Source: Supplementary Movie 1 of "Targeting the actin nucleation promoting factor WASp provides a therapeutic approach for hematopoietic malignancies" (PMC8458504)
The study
The authors test a small molecule, SMC #13, chosen by computer screening to bind WASp, a regulator of actin polymerization found only in blood-lineage cells. They ask what it does to malignant and healthy blood cells.

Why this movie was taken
It is the vehicle (DMSO) negative control for a migration assay; a companion movie shows cells given SMC #13. The cells are primary chronic lymphocytic leukemia (CLL) lymphocytes isolated from the blood of untreated patients, incubated 24 h with vehicle, then seeded on a chambered coverslip coated with ICAM-1 and SDF-1α and left about 30 min at 37 °C to settle. Single-panel DIC (transmitted light, no fluorescent marker), 20× objective, one field, one image every 5 s for 20 min; the printed clock runs 00:00 to 20:00 (min:s). Coloured lines are computer-drawn tracks (ImageJ TrackMate), one per analysed cell; the paper does not say what the individual colours mean. Printed scale bar 20 µm.

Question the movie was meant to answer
How do vehicle-treated CLL cells behave on this surface over 20 min, and how far, if at all, does each cell move?

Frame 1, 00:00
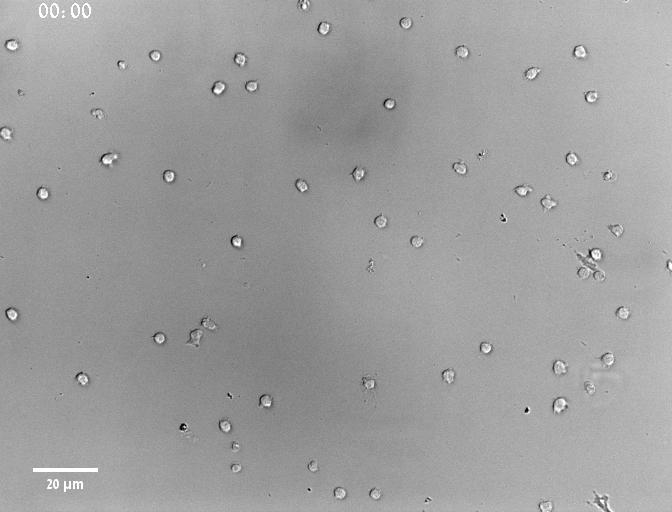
CLL lymphocytes are malignant B cells that normally use chemokine and integrin signals to home into lymph node and marrow, where they receive survival support. The coating mimics part of that route. From other work, SDF-1α acts through CXCR4 to activate the integrin LFA-1, which grips ICAM-1, while Rac and Cdc42 drive actin assembly. Cdc42 opens WASp, which switches on Arp2/3 to build branched actin, and myosin II pulls the rear forward. Because the chemokine coats the surface, probably without a gradient, any movement should be undirected. With DMSO alone, WASp is not targeted, so this movie sets the baseline motility.

After about 30 min of settling, the cells sit sparsely and mostly singly, so crowding should rarely limit movement. Most are compact and round, suggesting weak spreading or little polarization. A minority are angular or carry short spikes and pointed extensions, including the pair in the close-up, so some have begun to remodel their cortex and probably adhere. A few ragged or elongated bodies may be debris, dying cells or other cell types. One frame cannot show who migrates. By the printed bar the cells measure only about 4 µm, small for lymphocytes, so cell diameters are a safer measure of distance.

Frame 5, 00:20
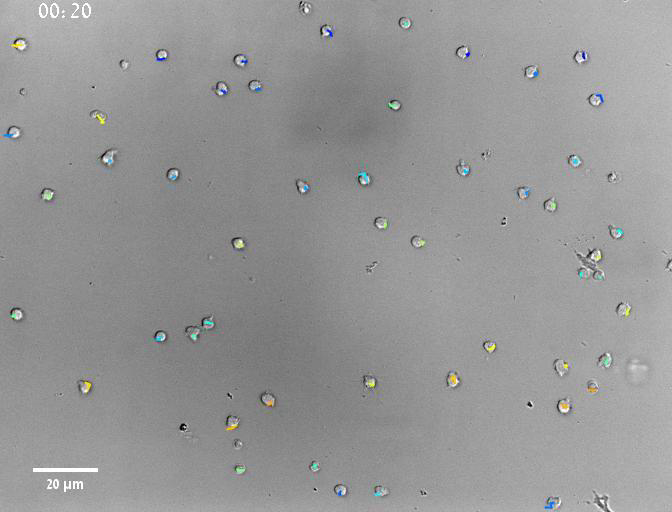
The CLL cells are already active: within 20 s many reshape their cortex, and some change position. The fastest, near one edge of the field, glides steadily by about half its diameter. Several others shift by a third to a half, while cells such as those beside the elongated body barely move. Debris stuck to the surface stays almost still, so stage drift cannot explain the larger shifts. Many displacements share a direction, and a blurred, cell-sized body still suspended above the surface drifts about two diameters the same way while coming toward focus. Slow flow therefore probably pushes loosely attached cells; the coating alone should not impose a direction.

Shape is better evidence of active machinery. The angular cells, including the close neighbours noted earlier, pull in their pointed extensions and become more compact, while some round cells become angular or taper at one side. Such rapid turnover probably reflects actin assembly at protrusions and myosin-driven retraction, with weak adhesions forming and releasing. The earlier spikes therefore look like transient probes rather than stable polarity. Whether these steps add up to persistent migration remains open.

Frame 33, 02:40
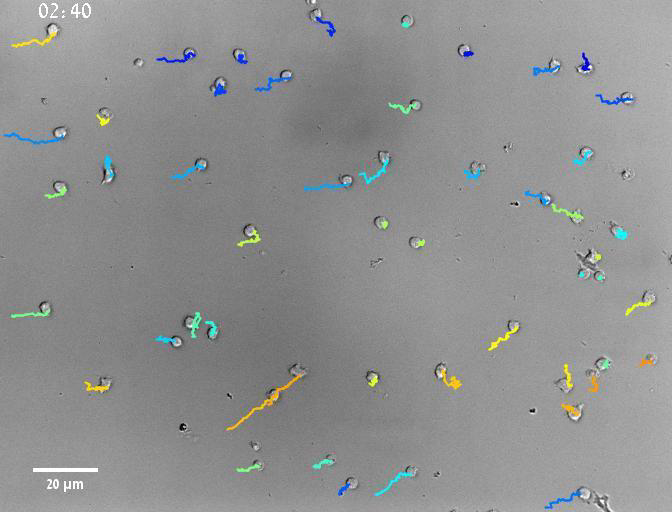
Over a little more than two minutes the CLL cells split into behaviours. About half travel one to three diameters, the fastest about four, mostly in one shared direction and with small jagged steps; about a third stay within half a diameter, including those by the elongated body. Loose specks and small untracked bodies travel the same way while attached debris stays put, so the flow suspected earlier now looks likely. The suspended body also reaches the surface, by about 00:50, and then gains less than one diameter, probably slowed by contact or adhesion. The long tracks therefore probably mix crawling with passive drift or rolling of weakly held cells.

The cells moving across or against that trend give the clearest evidence of crawling. In the close pair, one cell spreads into a ragged shape and advances, then rounds up and backs away, while its neighbour turns sharply. Another cell elongates and moves crosswise, and a few move backward. Such changes probably reflect actin-driven protrusion, transient LFA-1 grip on ICAM-1 and myosin contraction. The reversals suggest that polarity is short-lived in these cells, as expected without a guiding gradient.

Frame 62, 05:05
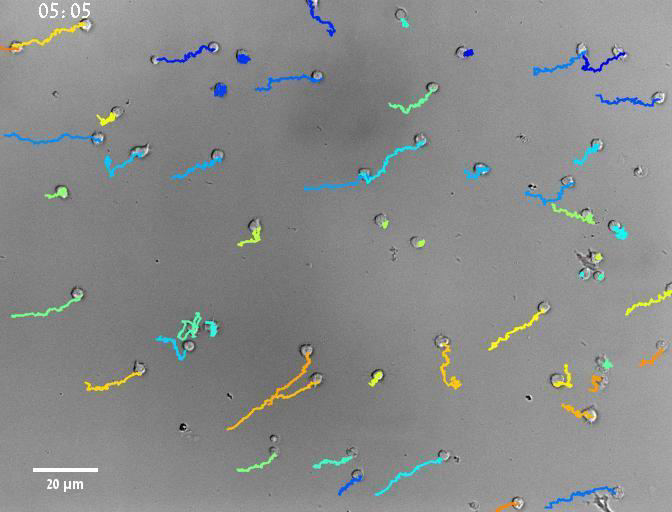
The CLL cells keep the same mixed behaviour, with crawling now better resolved. Many round cells advance one to two diameters along the shared direction, the fastest nearly three, and others enter from the upstream side. Small loose bodies drift the same way by about one to one and a half diameters, and a few fine specks by two to nearly three, as far as the fastest cells. Passive transport could therefore supply most of the round cells' travel, though it does not exclude added crawling.

Active cells change shape as they turn. The elongated crosswise cell spreads into a ragged star, turns sharply onto a new course, then stretches out again, probably as Arp2/3-driven protrusions compete until one wins and myosin gathers the rest. The ragged cell of the close pair crawls against the trend, meets a round neighbour and loops back, ending with little net gain. That neighbour sidesteps during the encounter, perhaps nudged, then resumes its drift.

About a third of the cells, including those by the elongated body, stay put and compact, so they are probably firmly held but unpolarized. Path length therefore overstates directed migration.

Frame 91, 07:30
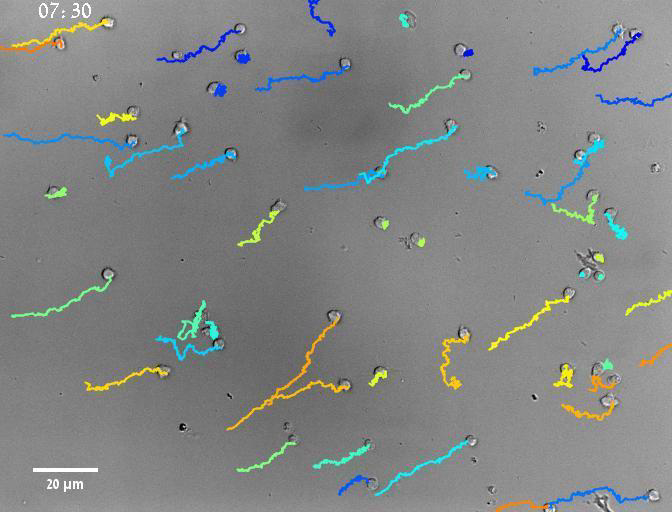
The CLL cells keep dividing into drifters, crawlers and held cells, and the case for passive transport strengthens. Moving round cells cover another one to two diameters along the shared direction, and the fastest nearly three. Small loose bodies again span about one to one and a half, one speck outruns most cells, and a debris clump drifts up beside a cell that stays put. Drift alone could carry many round cells.

Crawling shows best where shape and path change together. The ragged cell of the close pair stretches one to two diameters away from its companions, trails fine spikes, which may be retraction fibres, then doubles back along its path. Its front probably lost the contest with myosin contraction or rear adhesion. Meanwhile, the round neighbour drifts past below and comes up against the third cell. The cell that ran crosswise earlier now travels over three diameters, but mostly along the shared direction, so flow could have helped it. It then turns crosswise at about 07:00 and shortens; that turn, made while it extends a spike, is the better evidence of its own front.

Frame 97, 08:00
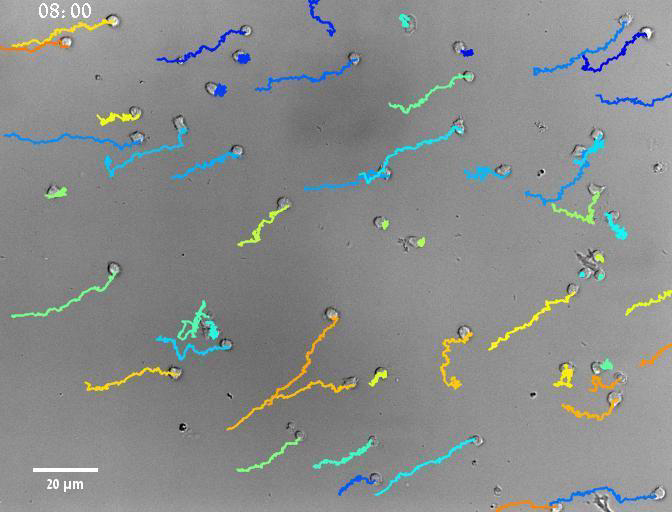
The CLL cells keep switching adhesive state, so held and moving look like temporary conditions rather than fixed classes. One cell that had dithered within a small area now leaves it, covering about one diameter in 30 s along the shared direction. Weakening of its LFA-1 grip, a fresh protrusion or both could explain this, since flow would carry it the same way once released. Another, a long-distance traveller, stalls and slips back slightly while its neighbours advance, probably having caught on ICAM-1.

The round neighbour of the close pair moves off from the third cell by about half a diameter, so their contact made no lasting attachment. The ragged cell stays behind with little net movement.

Cell shape again turns over within seconds: one cell lengthens across the trend, others grow corners, and an angular one rounds up. This fits competing actin protrusion and cortical contraction. Most round cells still advance together, and loose debris creeps along too, so drift remains a confounder.

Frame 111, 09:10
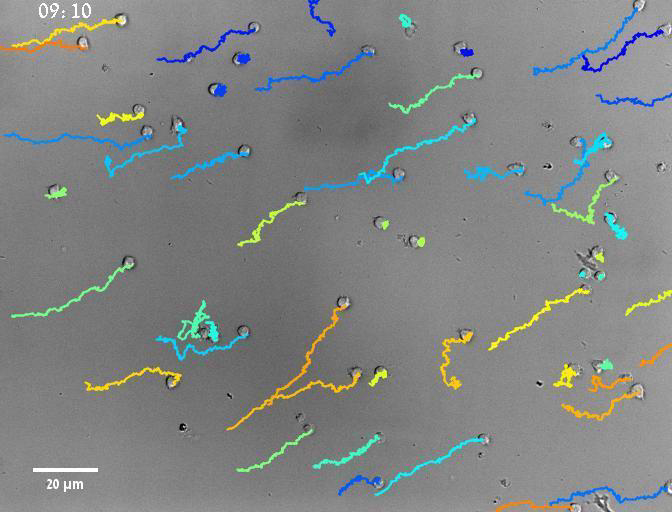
The CLL cells continue their divided behaviour, and one now gives clear evidence of active movement. A cell that had been travelling with the trend, just below the close pair, stops, becomes angular with short spikes, then moves back and across the flow by most of a diameter, largely in the last 35 s. Drift cannot easily explain that turn, so a new actin-driven front probably gained LFA-1 grip while its old front collapsed.

Another traveller flattens crosswise, then rounds up within about 30 s and continues along the shared direction, so a stretched shape need not produce a change of course. The ragged cell remains against the third cell, while their former neighbour moves more than one diameter farther away, supporting the view that contact with it was transient.

Most round cells advance about half to one and a half diameters. Loose debris covers half to nearly one, so drift could supply much of that motion, though not necessarily the fastest cells' excess.

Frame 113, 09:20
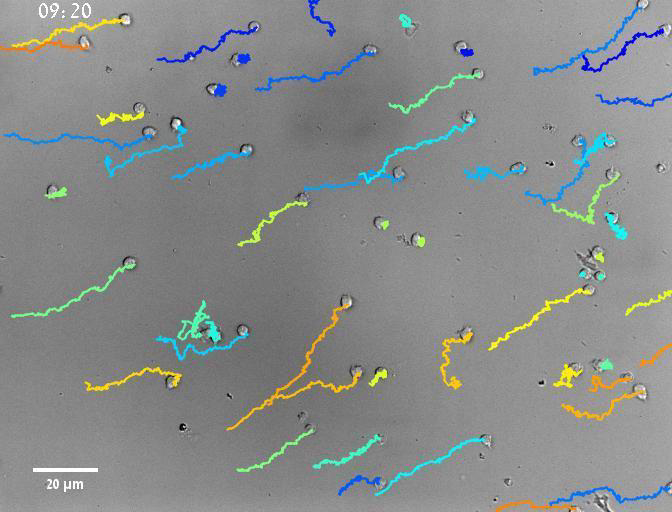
The CLL cells mostly continue as before, taking steps of up to about a quarter of a diameter in these 10 s. Loose debris creeps a similar distance along the shared direction, so the short advances of round cells still cannot be told from drift.

Cells that resist that trend say more. The former neighbour of the close pair, until now a traveller, stalls and slips back very slightly, probably through a brief LFA-1 grip on ICAM-1. The cell that recently reversed below the pair also makes almost no further progress, so its new front has not yet produced a sustained run.

Shape again changes faster than position. A tapered cell gathers into a compact round body almost in place, and an angular traveller smooths its corners while still advancing slightly. The ragged cell remains against the third cell, its outline spreading more irregularly. This fits local actin protrusion and myosin-driven cortical contraction, which alter shape within seconds without necessarily moving the cell.

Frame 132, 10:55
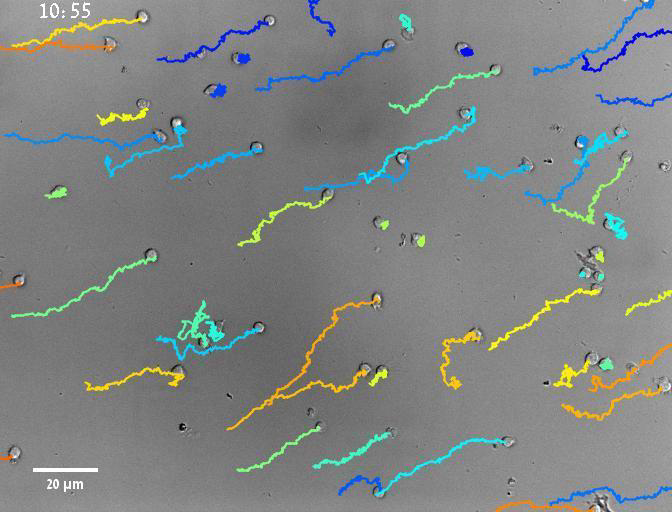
Several CLL cells now turn or back up against the shared drift, strengthening the case for active motility. One traveller overshoots, then curves across the trend and slightly back, by more than a diameter. Another stops and retreats about half a diameter, and one at the lower edge of the field also slips back. Each probably lost its leading protrusion while a new actin-driven front gripped ICAM-1, though brief tethering could explain the small retreat.

The ragged cell rounds up and draws away from the third cell, so this longer contact was also reversible. The cell that had reversed below the pair hesitates, then moves almost a diameter crosswise. A cell that had dithered for minutes breaks away and ends beside a stationary neighbour, showing that held cells can still be released.

About half of the cells advance, typically by two-thirds to one and a half diameters and at most about two, as new ones enter from upstream. Small free bodies commonly cover about one and a fine speck nearly two, so drift could explain most of this travel.

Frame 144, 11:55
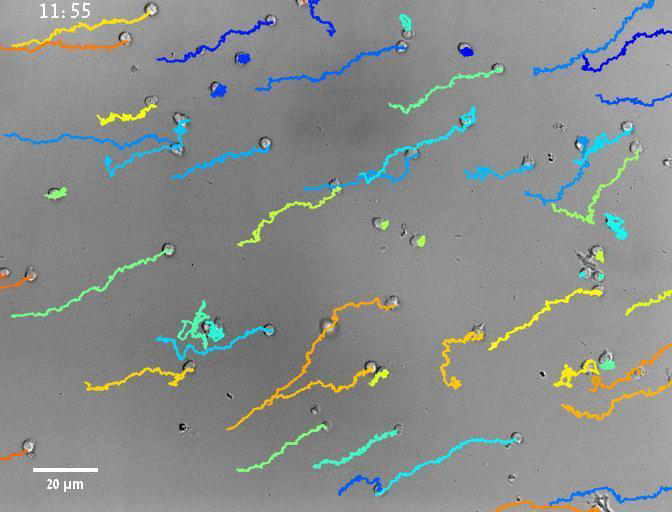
Another arriving body gives direct evidence of flow over the CLL cells. It appears as a faint blur and sharpens toward the coated surface, near a traveller's old path, as a suspended, probably cell-sized particle would when sinking. It drifts about five to six cell diameters in 40 s along the shared direction, slowing as it descends. This fits fluid moving more slowly near the surface, although adhesion could contribute later. Surface cells are far slower: over a third advance about two-thirds to one diameter in the full minute and most of the rest stay nearly in place, so LFA-1 grip and surface drag probably restrain them.

Some cells still oppose or cross this flow. The ragged cell moves about one diameter crosswise to rejoin the third cell, so their earlier separation did not last. The cell that broke free beside a stationary neighbour curves back by about half a diameter while that neighbour lengthens, probably through renewed actin protrusion and brief ICAM-1 grip.

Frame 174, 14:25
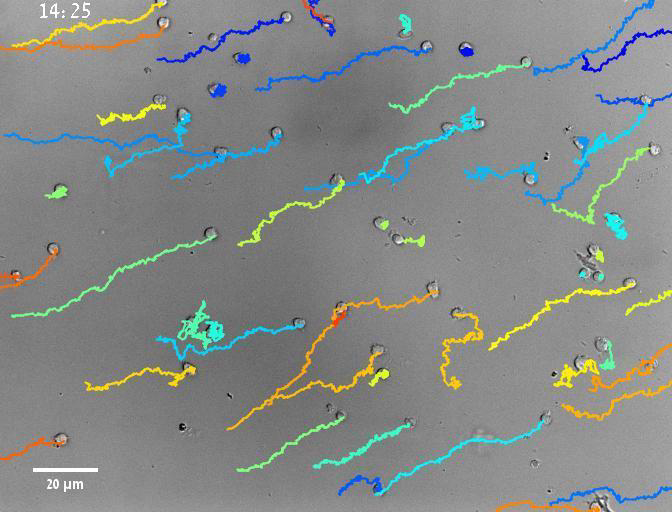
Two CLL cells now crawl against the shared drift, the clearest active migration so far. One, held near a neighbour since the start, keeps its place until about 13:10, spreads irregularly, then moves about one and a half diameters upstream. The other turns crosswise, then upstream, by nearly two diameters. Flow cannot push cells this way, so actin-driven fronts probably gained LFA-1 traction on ICAM-1 while myosin retracted the rear. In other work T cells (PMC6527389) and mouse marginal-zone B cells (PMC5741619) migrate upstream on ICAM-1 under flow, but two cells do not establish that here.

The body that sank at about 11:55 is now a tracked, angular cell. It advances only about one diameter in two minutes after reaching the surface, so adhesion probably did help stop it, with protrusion following.

Another traveller stretches along its path at 13:10, rounds up within 25 s and keeps going. Moving round cells commonly cover one to two diameters, the fastest about three, against roughly one to two for loose debris, so drift could carry most of them.

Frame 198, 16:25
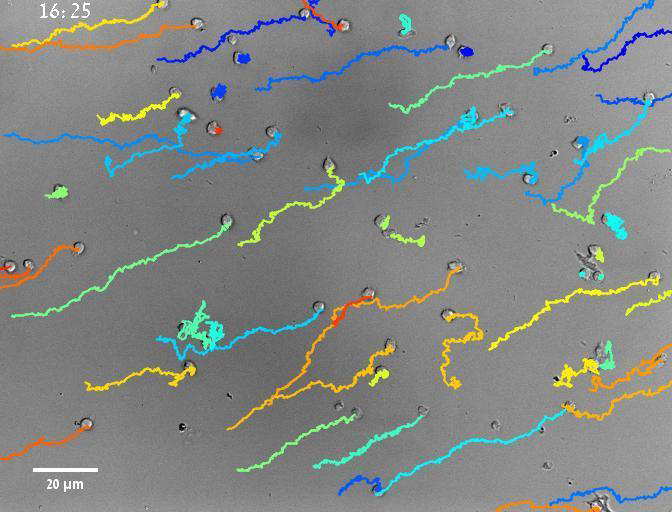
The CLL cells show how quickly the surface can capture a cell and later release it. Another body sinks into focus as a round, cell-sized particle, drifting more than one diameter in its last 20 s of descent and landing at about 15:15, then hardly moves for over a minute. Its abrupt arrest without much spreading probably reflects LFA-1 engaging ICAM-1. The cell that landed at about 12:00, by contrast, rounds up and advances over two diameters, so its slowing was only temporary.

Active crawling spreads to another cell. One traveller leaves the drift, becomes ragged, moves nearly one and a half diameters crosswise and slightly upstream, then tapers, probably after a new actin-rich front gained traction. The two upstream crawlers each gain less than a further diameter or so, and one elongates and comes up against a stationary neighbour.

Moving round cells typically cover one to two diameters, small loose bodies roughly half to one and a half. Drift still contributes, though size and height above the surface could also explain the difference.

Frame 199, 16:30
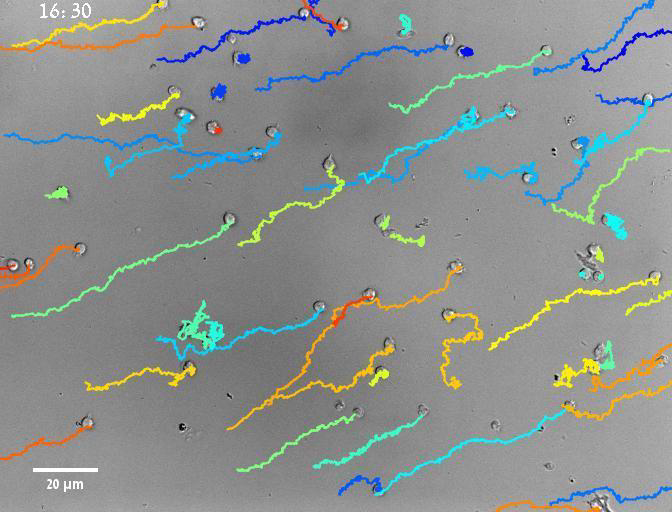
The CLL cells barely change in these 5 s, as expected for such a short interval. Most shift by no more than about a quarter of a diameter, and loose specks shift by a similar small amount, so these steps cannot separate crawling from drift. Some travellers advance slightly while one or two slip back a little, too little to count as a new reversal.

The cell that recently turned off the drift is still tapered, with its point facing along its latest crosswise path and its body almost in place. That orientation suggests the point is a leading, actin-supported protrusion rather than a trailing tail, although a brief tether could also draw out the cortex. Its shape holds without measurable advance, so polarity and traction need not act together at every moment. Cells that were held remain held, probably because their adhesions outlast this interval.

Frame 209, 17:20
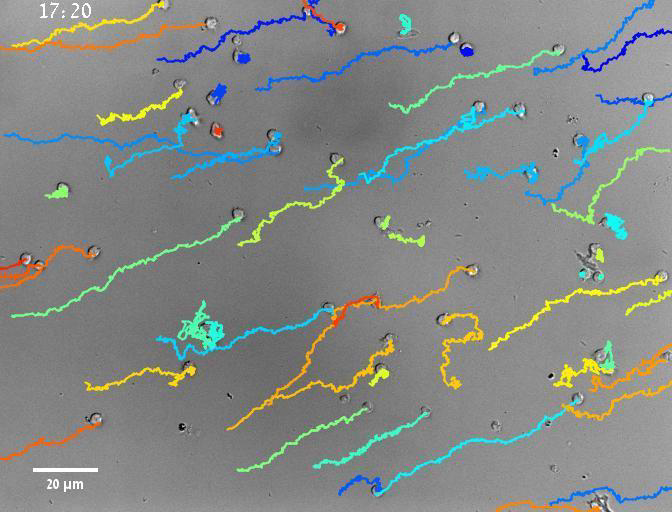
The CLL cells keep changing shape faster than they gain ground. The tapered cell from the last note draws in its point, becomes compact and shifts just over half a diameter mostly along the shared direction. That weakens my view of the point as a leading protrusion; a failed front or a brief tether now fits as well. Nearby, an elongated cell extends several spikes and becomes angular with little net movement, probably because competing actin protrusions do not find coordinated traction.

One cell that has looped across the field gains about half a diameter more upstream, the best evidence of crawling here. A dithering cell leaves its patch by nearly a diameter, partly crosswise. Another traveller covers about one and a half diameters and comes up against a slower neighbour, where the contact is still too new to call adhesion.

Most round travellers advance about three-quarters to just over one diameter, against roughly half for loose debris. A faint, out-of-focus body drifts farther, consistent with continuing flow above the surface.

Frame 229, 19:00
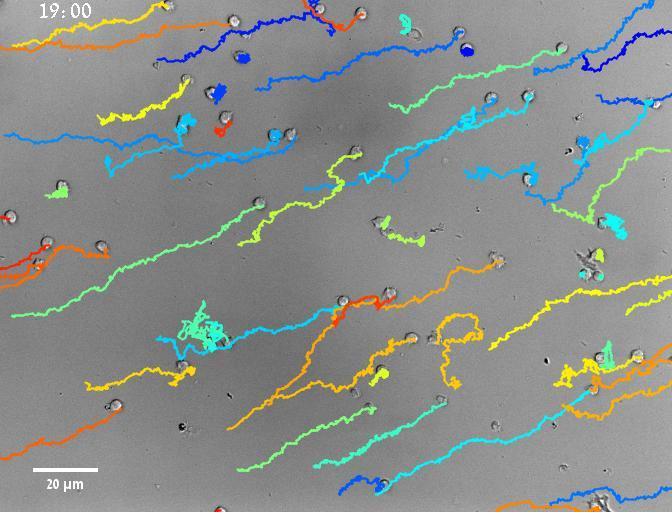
The CLL cells show again that capture by the surface is reversible. The body that landed at about 15:15 stays put at first, angular, then rounds up and moves off by about one diameter. The one that landed near 12:00 stalls until about 18:25, then advances most of a diameter or more in the next 35 s. Both probably lost LFA-1 grip on ICAM-1 and were carried onward, although new crawling could contribute.

The traveller that met a slower neighbour slides around it and separates by 19:00, while the neighbour stays. The ragged cell of the close pair, after minutes of looping, slips past the third cell and stretches out beyond their patch by nearly two diameters, partly across the drift. Neither contact was strong enough to hold.

Active motility is clearest in the looping cell, which gains about one and a half diameters upstream and partly crosswise, mostly between 17:55 and 18:45, closing much of its loop. Its front has kept traction unusually long for this field, probably through sustained actin assembly and myosin-driven rear retraction.

Moving round cells commonly advance about one to one and a half diameters, loose debris up to about the same, and new cells enter upstream, so drift persists.

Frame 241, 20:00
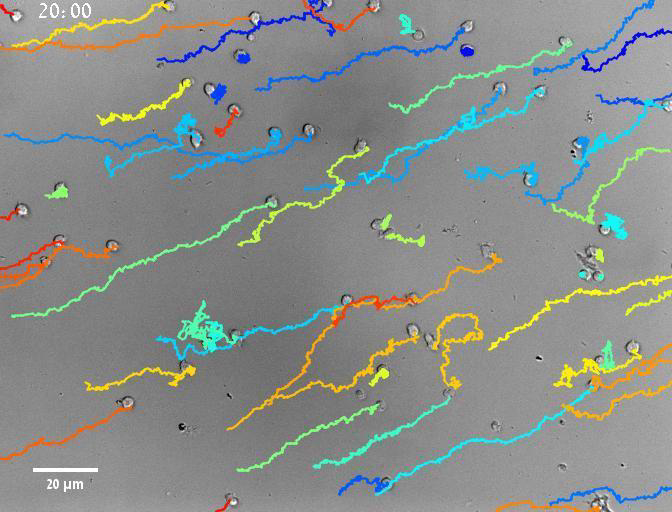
The CLL cells stay active to the end, and late active movement is clearest in cells leaving the shared drift. The cell that ran crosswise early, held since about 07:30, turns angular, spreads into a star by about 19:30, then elongates and moves just over a diameter crosswise. One far traveller becomes ragged and moves about a diameter crosswise and slightly upstream. Both probably built actin-rich fronts with fresh LFA-1 traction. The looping cell lengthens but barely advances as a traveller comes up beside it, so its upstream run has stalled.

The body that landed near 15:15 keeps moving by about two-thirds of a diameter, confirming release. Moving round cells commonly gain half to one diameter, small free bodies up to about the same, and new cells enter upstream.

Over 20 min, vehicle-treated cells range from held within one or two diameters to carried or crawling about twenty. They clearly remodel, adhere reversibly and sometimes crawl, but drift probably inflates the longest paths. Directional comparison with SMC #13 must allow for flow, and this control alone cannot show WASp's contribution.

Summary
CLL lymphocytes normally use CXCR4 signalling to activate LFA-1, which grips ICAM-1, while Arp2/3-built actin pushes the front and myosin II contracts the rear. None of these molecules is labelled here, so their roles are inferred. From 00:20, vehicle-treated cells reshaped within seconds and split into held, wandering and long-travelling behaviours; over most intervals about a third to a half of them hardly moved. Most travellers shared one direction. Loose debris moved the same way, often about as far as typical moving cells, and suspended bodies drifted as they sank (about 00:20, 11:55 and 15:10), so flow probably carried weakly attached cells.

Active crawling stood out against this drift. The ragged cell of the close pair repeatedly advanced and doubled back (02:40–11:55) and left its patch by 19:00. Two cells moved upstream by 14:25, and one of them, the looping cell, ran upstream again mainly from 17:55 to 18:45. Held and moving were often temporary states: landed bodies stalled and later moved on, and a long-held cell left its place late. Protrusion, traction and polarity therefore seem to be present but poorly coordinated and short-lived in most cells. In other work, chemokine-driven LFA-1 adhesion is impaired in CLL cells through defective Rap1 signalling (PMC5704171), which would fit weak grip but is not tested here.

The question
The movie answers partly. Vehicle-treated CLL cells remain active, changing shape, turning, attaching reversibly and sometimes crawling. Distances vary widely. At 20:00, several cells remain within one or two diameters of their start, including those beside the elongated body. Others loop with little net gain. Many travel about ten diameters or more, and the farthest about twenty, nearly 90 µm by the printed bar, although that bar makes the cells only about 4 µm wide, implausibly small. The 07:30, 10:55, 16:25 and 20:00 frames show this spread. How much of it is self-driven remains unclear, because the long paths align with drifting debris. The companion SMC #13 movie also has long, parallel tracks, up to at least about 65 µm by its bar and in a different direction, while many other cells there stay put, so path length alone is a poor measure of crawling in either movie. This control alone cannot show what SMC #13 or WASp does.

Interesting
1. A few cells move upstream (the former held neighbour and the looping cell, about 13:10–19:00). Actin-driven crawling is likely; true flow sensing, known on ICAM-1 in T cells (PMC6527389) and mouse marginal-zone B cells (PMC5741619), is a guess. Test with controlled shear, reversed flow, LFA-1 blockade and Arp2/3 inhibition.

2. Cells switch between arrest and release, including newly landed bodies (11:55–20:00). The switching is clear; changing LFA-1 affinity is only a plausible cause, since patchy coating or uneven flow could do the same. Test with active-LFA-1 reporters, interference reflection imaging, and surfaces lacking ICAM-1 or SDF-1α.

3. Three cells stay beside the elongated body throughout. Another traveller reaches a second irregular body at the lower edge by 10:55 and remains there to the end, although an earlier one passed by. These bodies could be adherent monocyte-derived or stromal-like cells retaining CLL cells, but debris or chance is possible; my confidence is low. Test by staining for CD14, CD68 and CD19, and by depleting monocytes.

